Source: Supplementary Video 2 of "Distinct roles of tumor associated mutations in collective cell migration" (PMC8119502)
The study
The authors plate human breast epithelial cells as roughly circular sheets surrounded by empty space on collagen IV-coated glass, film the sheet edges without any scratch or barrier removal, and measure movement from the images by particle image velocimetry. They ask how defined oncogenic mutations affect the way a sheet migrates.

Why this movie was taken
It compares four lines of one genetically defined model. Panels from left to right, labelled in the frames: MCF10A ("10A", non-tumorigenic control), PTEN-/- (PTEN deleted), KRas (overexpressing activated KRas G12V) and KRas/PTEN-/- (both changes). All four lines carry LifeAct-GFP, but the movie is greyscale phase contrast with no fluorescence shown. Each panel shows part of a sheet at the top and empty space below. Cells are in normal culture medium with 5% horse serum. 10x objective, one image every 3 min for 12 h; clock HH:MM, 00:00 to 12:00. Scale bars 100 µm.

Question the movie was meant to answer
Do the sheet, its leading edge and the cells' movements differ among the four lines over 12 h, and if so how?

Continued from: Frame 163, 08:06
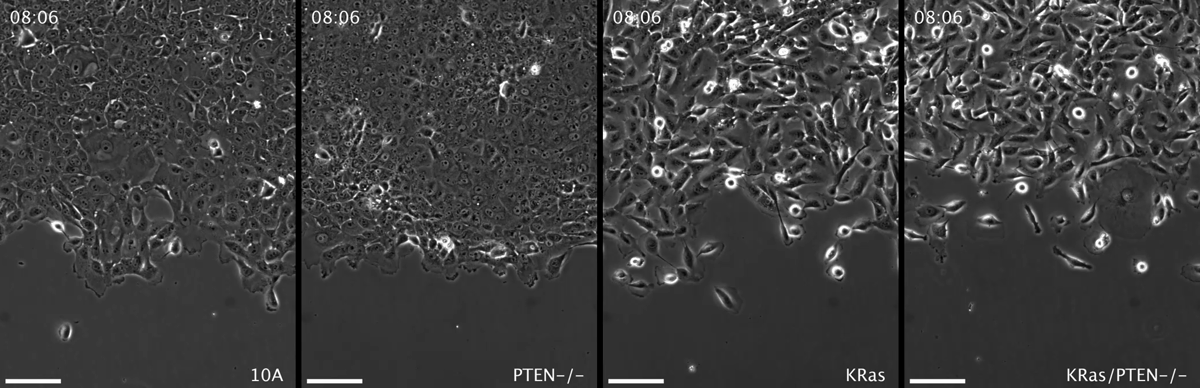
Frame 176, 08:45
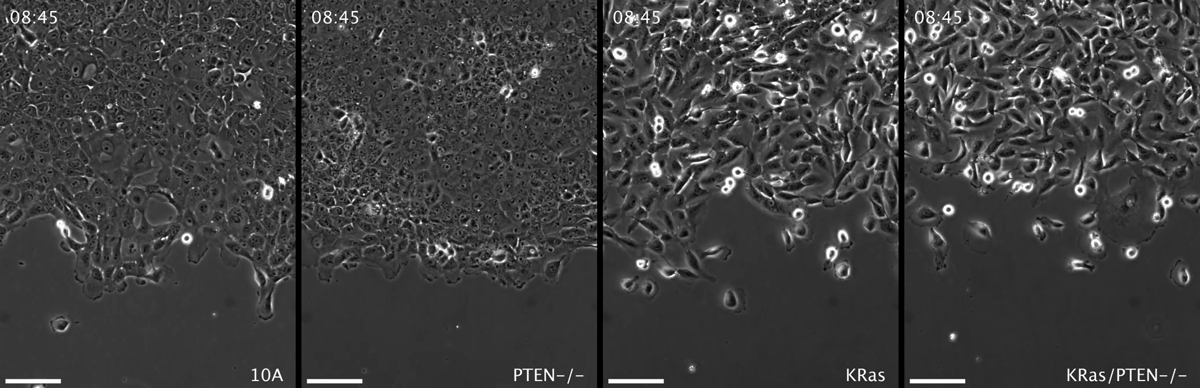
Cell division is pulling more KRas/PTEN-/- cells out of crawling. Two spheres left round at 08:06, one behind the margin and one at it, cleave by 08:33 and 08:39, and a deeper sphere splits by 08:12; all three pairs are still round at 08:45. Meanwhile an outlying spindle, at least two marginal cells and a deeper cell round up, mostly between 08:18 and 08:33, probably for mitosis but not yet cleaving. The giant cell starts to move: from about 08:27 its sheet-facing edge pulls away from the cells behind it, and its nucleus has shifted roughly 10 µm outward by 08:45, so it can release its rear and advance.

The isolated 10A cell flattens and spreads again by 08:33-08:45 without dividing, so it had been weakly spread rather than mitotic. The 10A pair behind the margin has largely flattened, a marginal sphere cleaves by 08:39, another appears to divide by 08:45, and an attached lobe reaches about 20 µm outward. The opening behind the middle of the margin has grown to about 60 µm.

KRas spheres also cleave inside the sheet, while the farthest spindle becomes compact with little gain. PTEN-/- daughters stay bright in a small patch just behind the edge, and the joined front gains about 7 µm.

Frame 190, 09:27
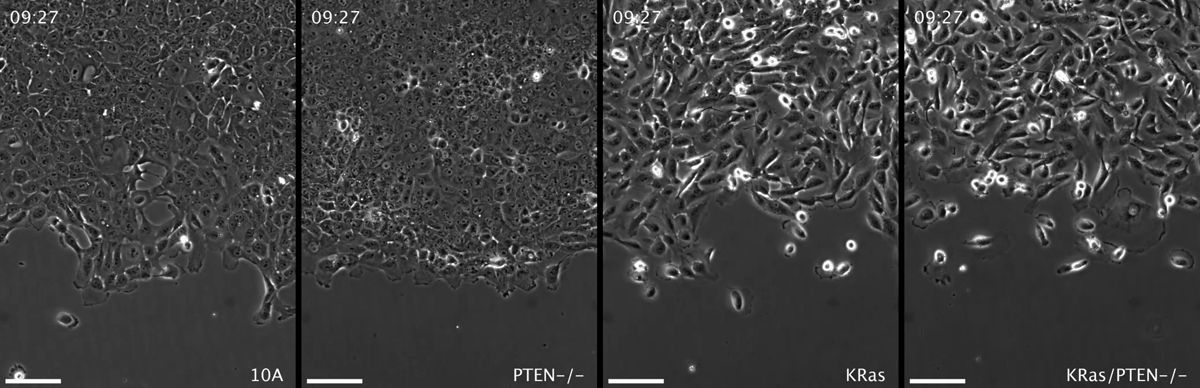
Rounding in KRas/PTEN-/- is again confirmed as mitosis, and respreading can be faster here than in earlier pairs. A sphere outside the margin pinches by 09:00, is a touching pair by 09:06, and its daughters begin to darken and flatten by 09:21-09:27 beside a ruffled neighbour. Another behind the margin splits only by 09:12 and stays round at 09:27. So recovery time varies within this line too, perhaps with local adhesion. The giant cell keeps moving, its nucleus shifting a further 15-20 µm outward behind its broad lamella.

In KRas, the marginal daughters regrow irregular protrusions, while an outlier pulls in its extension by 08:51 and stays round and undivided, so mitosis is only likely.

The 10A marginal sphere divides by 09:00-09:06 and its daughters have partly flattened by 09:27. Yet another opening appears deeper behind that margin from about 08:57-09:06, crossed by thin strands, as expected when neighbours pull apart but some contacts hold.

The PTEN-/- daughters near the edge keep flattening while small bright clusters form deeper in, probably further divisions. The joined front gains about 12 µm.

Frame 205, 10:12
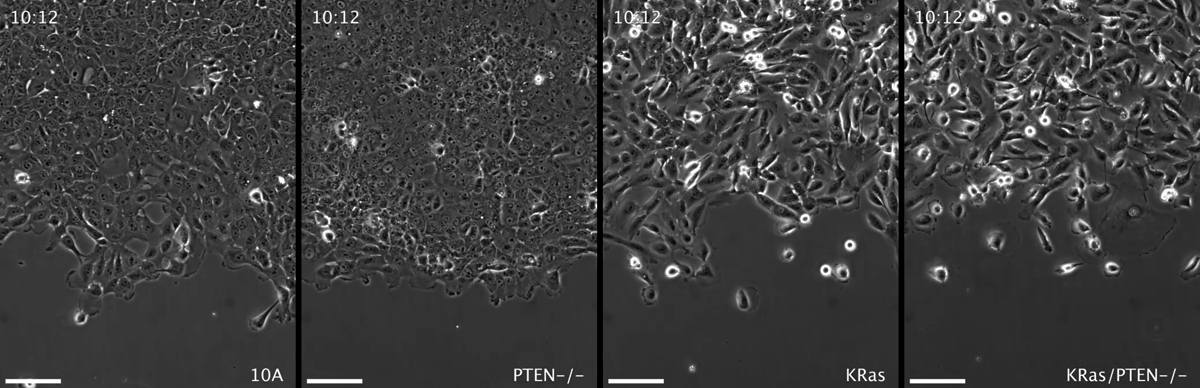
Mitosis still takes KRas/PTEN-/- cells out of crawling at different stages. Two neighbours inside the sheet pull in and become clean spheres by 09:42-09:48, one keeping a thin strand like a retraction fibre; neither has cleaved by 10:12. A marginal sphere elongates at 09:48 and is a pair by 09:57, still round at 10:12, whereas the older pair beside the giant cell mostly darkens and spreads after 09:48.

Outside that margin, a flattened cell forms a crescent lamella by 09:36, pulling away on a thin tether. Once the tether is gone, around 09:57, the crescent has collapsed into a spindle, so its polarity was brief. Two outlying cells likewise become compact with little net gain.

In KRas, one outlying sphere stays undivided throughout, so weak adhesion or mitotic delay is possible.

The isolated 10A cell rounds while moving about 30 µm along the front, and an attached edge cell stretches outward with a fan-shaped tip. PTEN-/- edge cells extend small lobes as their joined front gains about 11 µm.

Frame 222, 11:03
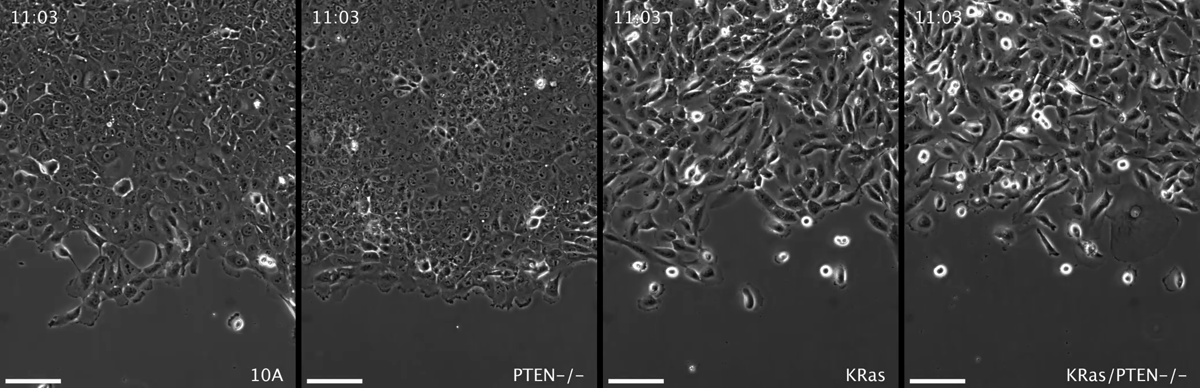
Mitosis accounts for both neighbouring KRas/PTEN-/- spheres left undivided at 10:12. One elongates by 10:21 and is a pair at 10:30; the other, with the thin strand, is a pair by 10:30-10:36. The first pair begins losing its halo by 11:03 while the second stays bright, so even adjacent divisions recover at different rates. Another sphere deeper in splits by 10:36. More cells inside and outside the margin become spheres without cleaving, while the giant cell stays put.

In KRas, one outlying sphere becomes a pair by about 10:45, so it was in mitosis; several others remain undivided.

The stretched 10A edge cell loses its link to the sheet by about 10:30, rounds, and shifts roughly 30 µm sideways, probably because its outward pull outlasted its junction. Conversely, the isolated 10A cell appears to flatten and join a marginal lobe, supporting reversible detachment. Marginal 10A cells also divide. PTEN-/- lobes spread and the joined front gains about 14 µm.

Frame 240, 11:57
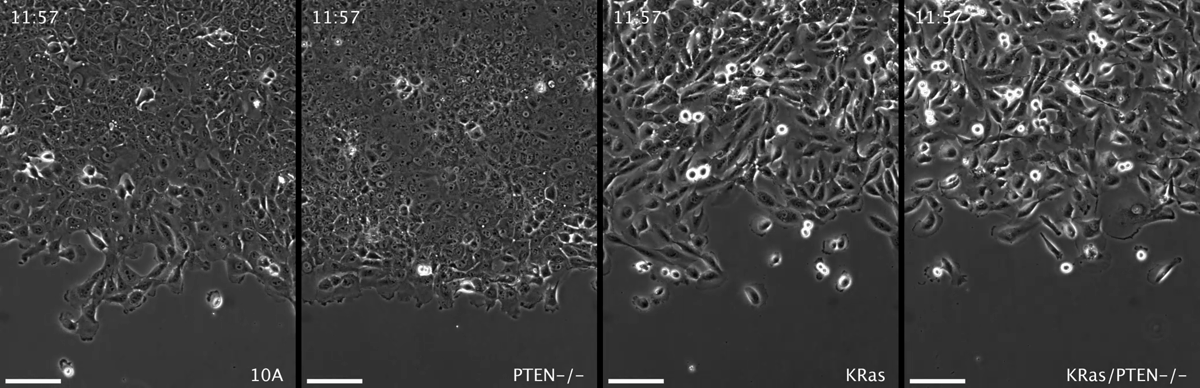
The KRas/PTEN-/- giant cell gives up its leading lamella. Between about 11:12 and 11:39 it pulls in its outer edge by roughly 50 µm while its nucleus stays in place, so a front it had held for hours was not permanent; local loss of integrin adhesion under actomyosin tension is a likely cause. A smaller neighbour widens into a fan beside it. An outer sphere divides by 11:12, and by 11:30 one daughter has a ruffled fringe while its sister stays round. Recovery therefore differs even between sisters; in other work, activated HRas made sister MCF10A cells respread unequally (PMC7614879).

In KRas, outlying spheres also divide, including one that becomes a pair by 11:48, supporting mitosis over weak adhesion for them.

The detached 10A cell moves about 55 µm obliquely back toward the sheet, roughly 1 µm/min, while the attached lobe stays outside the main front. PTEN-/- edge cells round up and probably divide without breaking the margin. After nearly 12 h, 10A and PTEN-/- remain cohesive and have advanced by roughly 140 and 160 µm, whereas both KRas lines disperse individually and have filled about 65-90 µm of new ground.

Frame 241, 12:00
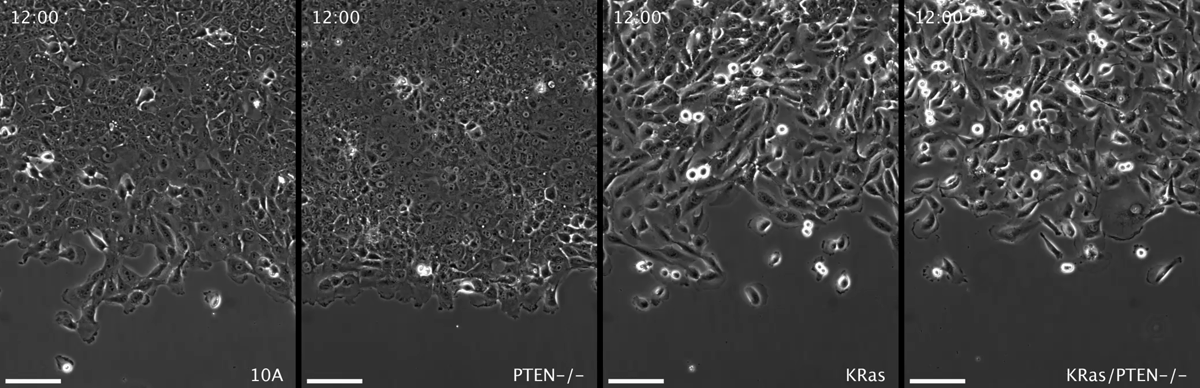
A KRas/PTEN-/- cell just beyond the margin enters anaphase or early cytokinesis in these last three minutes: a single sphere at 11:57, it is elongated with two dark centres at 12:00. It was therefore mitotic rather than poorly attached. A nearby sphere, ringed by dark remnants of its contacts or blebs, stays undivided, and a marginal cell becomes more compact, perhaps starting to round up. The giant cell's retracted edge holds still, so its pull-back has paused. The other lines scarcely change.

Over 12 h, the genotypes differ in cohesion and in how cell movement adds up to advance. PTEN-/- cells keep a joined, nearly even front that gains about 160 µm; 10A cells gain about 140 µm, stay joined, but send out lobes and shed occasional cells. Both KRas lines move individually, with brief polarity interrupted by mitotic rounding, and their margins gain only about 65-90 µm, unevenly. KRas G12V probably weakens junctions with or without PTEN, whereas PTEN loss alone does not break the sheet. Phase contrast cannot show the signalling responsible, and ranking cell speeds needs the velocimetry.

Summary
Sheet movement balances edge protrusion and substrate grip against cell-cell adhesion. 10A and PTEN-/- cells stay joined for 12 h, whereas both KRas lines begin as loosely connected spindles and move individually.

The PTEN-/- front advances steadily and almost evenly, by about 160 µm (13-14 µm/h). The 10A margin gains about 140 µm, with a multicellular lobe about 180 µm beyond the farthest starting point; openings form near its margin (from 02:30, 03:06, 05:06, 05:48 and 09:00), and cells detach, some rejoining. The KRas margins gain about 65-90 µm, unevenly, despite active crawling.

KRas cells lose polarity within tens of minutes and repeatedly round up. Many spheres divide, such as the farthest KRas cell at 02:03-02:06; a few bleb, some probably dying, though one blebbing KRas/PTEN-/- cell later divides (03:45-03:51). Bright patches behind the PTEN-/- edge include dividing neighbours (06:12-06:36). The KRas/PTEN-/- giant cell releases its tail at 02:03-02:06, shifts outward, mostly at 08:12-09:27, and retracts its lamella at 11:12-11:39.

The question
Partly answered. Cohesion and edge form differ clearly: 00:00, 06:06 and 12:00 show a joined, even PTEN-/- front, a joined but lobed 10A front, and ragged KRas and KRas/PTEN-/- margins with separate cells. Both KRas lines convert individual motion into less margin advance, and adding PTEN loss to KRas does not restore the sheet. 10A and PTEN-/- cannot be ranked from one sheet each: another MCF10A sheet in the paper's Video 1 gains about 190 µm by a similar measure. In other work, PTEN-knockout MCF10A cells did close wounds faster and with more coordinated movement (PMC9820126). Cell speeds and directional coordination need velocimetry and replicates. Starting density, division and cells leaving the field also affect advance, and phase contrast shows no signalling.

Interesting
1. The KRas/PTEN-/- giant cell spreads for about 11 h without dividing while neighbours cycle, and moves only about 65 µm, in bouts. It could be polyploid or senescent. Its size and persistence are certain, the cause is a guess, and it is one cell. DNA content, p21 and senescence-associated β-galactosidase staining, and counts across lines would test this.

2. Openings form inside cohesive sheets, some beside rounding cells: 10A from 05:06, PTEN-/- from 05:39, where three neighbours then divide and the hole shrinks. Mitotic rounding may pull weak contacts apart; fly epithelial cells lower E-cadherin as they round (PMC7132200). Front-generated tension is the alternative, since other openings have no obvious mitosis. The timing is clear, the cause is not. E-cadherin and histone reporters, traction microscopy and mitotic block would separate these.

3. Phase-bright halos last a median of about 14 min after cleavage in 10A (6 divisions), 60 min in KRas (29) and 51 min in KRas/PTEN-/- (23), by automatic tracking. One KRas/PTEN-/- sister pair differs (11:30), as reported for HRas G12V in MCF10A, although those cells respread faster than controls (PMC7614879). Neighbours may flatten 10A daughters, so a genotype effect is suggested, not shown. Blind timing at matched density, with paxillin imaging, would test it.

